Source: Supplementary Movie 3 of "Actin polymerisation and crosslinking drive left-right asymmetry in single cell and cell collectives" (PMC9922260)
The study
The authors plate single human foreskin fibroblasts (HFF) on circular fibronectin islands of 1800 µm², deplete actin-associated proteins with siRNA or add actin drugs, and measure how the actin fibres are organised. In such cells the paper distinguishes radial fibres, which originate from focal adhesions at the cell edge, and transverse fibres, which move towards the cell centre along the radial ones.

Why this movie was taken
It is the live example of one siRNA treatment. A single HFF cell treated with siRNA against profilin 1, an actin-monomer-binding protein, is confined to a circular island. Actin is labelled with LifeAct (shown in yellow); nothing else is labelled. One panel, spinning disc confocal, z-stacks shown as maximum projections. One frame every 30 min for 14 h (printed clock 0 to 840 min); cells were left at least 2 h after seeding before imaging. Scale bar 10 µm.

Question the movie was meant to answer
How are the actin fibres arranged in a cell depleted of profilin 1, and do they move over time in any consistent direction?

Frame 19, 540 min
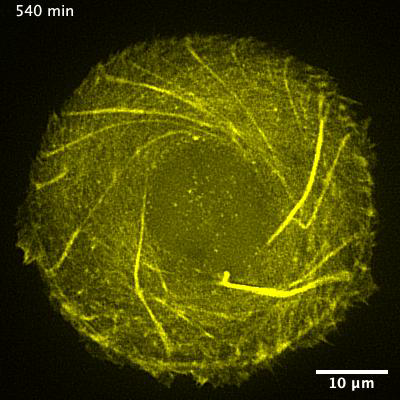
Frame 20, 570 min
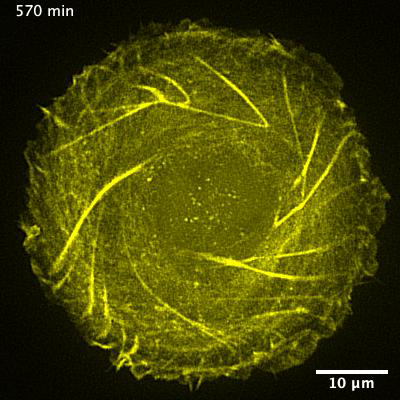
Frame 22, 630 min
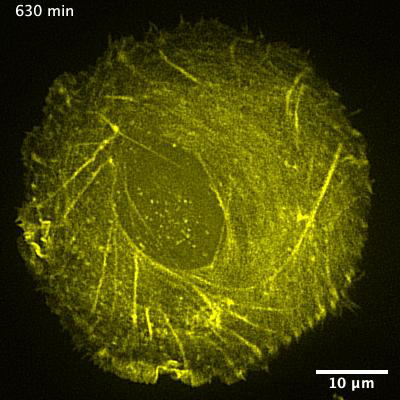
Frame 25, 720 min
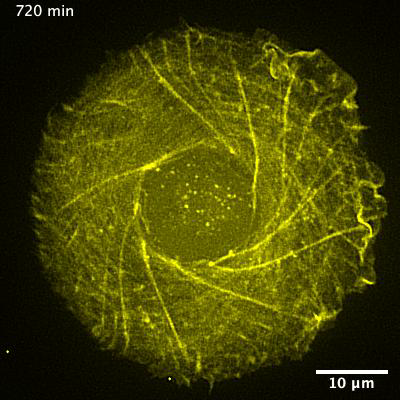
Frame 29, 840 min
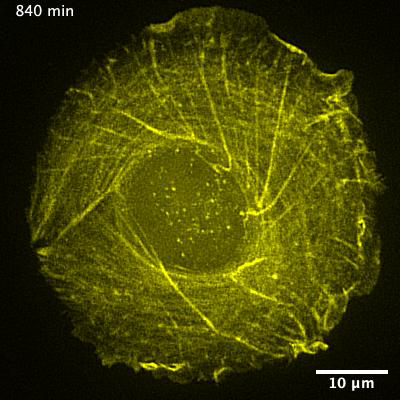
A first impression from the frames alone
Two fibres join into a hairpin, collapse into a dense clump and vanish. Seen: at 720 min two right-hand fibres meet at a beaded point beneath the nucleus; at 750 min they form a continuous smooth hairpin; at 780 min a dense bow-tie clump with radiating strands sits there; at 810 min only short hooked pieces and a comet-shaped body remain. The clump lies counter-clockwise of the hairpin tip, against the prevailing bias. Inference: two adhesion-anchored fibres become one contractile loop, which over-contracts and breaks. This is a possible way for the whorl to be reset before it can rotate continuously.

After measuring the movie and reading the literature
Actin hairpin and clump: real shapes, unproven sequence
A bent actin fibre and, half an hour later, a bright actin knot do appear beside the nucleus of one cell, but frames 30 minutes apart cannot show that one turned into the other.

The claim needs one fibre followed from hairpin to clump to fragments. That test cannot be passed with 30-min frames, and there is one event in one cell.

On a round island, a fibroblast's radial actin fibres grow inwards from adhesions and tilt one way, giving a whorl, here clockwise after profilin 1 depletion. The first reader saw two fibres join, form a hairpin, collapse and vanish, and proposed that collapses reset the whorl.

The shapes are seen: two fibres meeting at a bead (frame 25), a hairpin (26), a bow-tie clump up to 1.8 um wide (27), a hook and a comet (28). Brightness is steady, so this is not bleaching or lost focus. The clump is saturated in a maximum projection, so its density cannot be read.

Continuity is not seen. None of the three event steps rises above chance, either over the whole annulus or in the event's own sector with shifts and rotations allowed. In Movie 5 the same sector test traces 9 of 10 pairs at 3 min and 0 of 9 at 15 min. Two cautions: 5 of 28 main-movie pairs do exceed chance, so some structure can last 30 min, and a strongly bending fibre would escape both tests. Similar hooks and knots are visible in at least eight other frames.

Movie 5 shows one fibre shortening from 8.1 to 1.5 um in 18 min, with constant mean brightness and 7.7-fold less signal. So a bead or comet can be what is left of a fibre being lost. This is one latrunculin-treated cell, not profilin depletion. A crossing in that cell looks like a bow-tie by eye, but its measured density never approaches the clump, so it does not explain it. Condensation of the hairpin therefore stays possible, at about 15%.

The reset idea is not supported. Tilt keeps its sign in 29 of 29 frames; it weakens over hours, starting before the event; earlier dips recovered; and clump score does not predict the next change. The lowest value does follow the clump, which is a single coincidence. Rotation was not measured, nor myosin or tension.

The paper reports and plots the reversal of tilt, not these structures. Fusion of bundles and loss of slack fibres are known (PMC4714978). What remains is a set of still shapes; imaging every 10-60 s with myosin and an adhesion marker would decide.

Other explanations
1. The hairpin contracts into the clump and breaks (about 15%). For: same sector; dense clump with strands; ridge signal is largely retained from 26 to 27 and then falls; a strongly deforming fibre would fail my correlation tests; Movie 5 offers no equally dense clump made by crossing alone. Against: 1 event, no traced identity, and the one shrinking fibre resolved in time loses signal instead of condensing.
2. Real merging or crossing of several bundles, made to look denser by maximum projection and saturation (about 20%; it overlaps the best explanation). For: strands radiate from the clump. Against: no z data; width up to 1.8 um is more than one strand; the Movie 5 crossing scores lower.
3. Clumps reset the whorl (not supported; below 10%). Against: tilt keeps the clockwise sign in 29 of 29 frames (mean -49 deg in frames 1-17, -40 in 18-26, -24 in 27-29); weakening trends with time (rho 0.57, p=0.001) and begins before the event; dips at frames 18 (-31) and 22 (-32) recover next frame to -51 and -42; clump score does not predict the next tilt change (rho 0.16, p=0.40, n=28). For: the lowest tilt (-21, local sector 0) follows the clump at frame 28, then -25 and -28 at frame 29. Rotation itself was not measured.
4. Bleaching or a focus jump: unlikely; brightness is steady in frames 24-29.

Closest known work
Nearest: PMC4714978 (Tojkander 2015, opened): arcs fuse during inward flow, often at junctions with dorsal fibres; fibres not under tension are decorated by disassembly proteins and disappear. Same: fusion and loss of slack fibres. Differs: U2OS cells, no hairpin or clump on a circular island.
PMC9618044 (2022, opened): actomyosin without turnover aggregates and fractures; its introduction notes spontaneous severing of stress fibres at high strain. Same: clump-then-break idea. Differs: isolated contractile rings, myosin imaged.
PMC6432717 (Jalal 2019, opened): circular-radial-chiral-linear succession on such islands. Same: assay and tilt. Differs: no hairpin or clump in the passages read.
PMC7877910 (title and opening only): fibres assembling from the cortex beneath the nucleus, a possible source of new bundles.
Left as new: only the still shapes in one profilin-depleted cell, with no established dynamic.

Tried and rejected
Tracking identity over 30 min: global and local matching both leave all event steps within chance. Clump score against next tilt change: no relation. Movie 5 crossing as a measured analogue of the clump: blob score has no clear rise, so rejected. Fixed-box measurement of the shrinking fibre jumped to neighbours and was replaced by a seeded one. Conservation of actin from hairpin to clump: undecidable because of saturation and touching objects. Searches on detachment, foci, profilin aggregates and breakage gave no closer match.

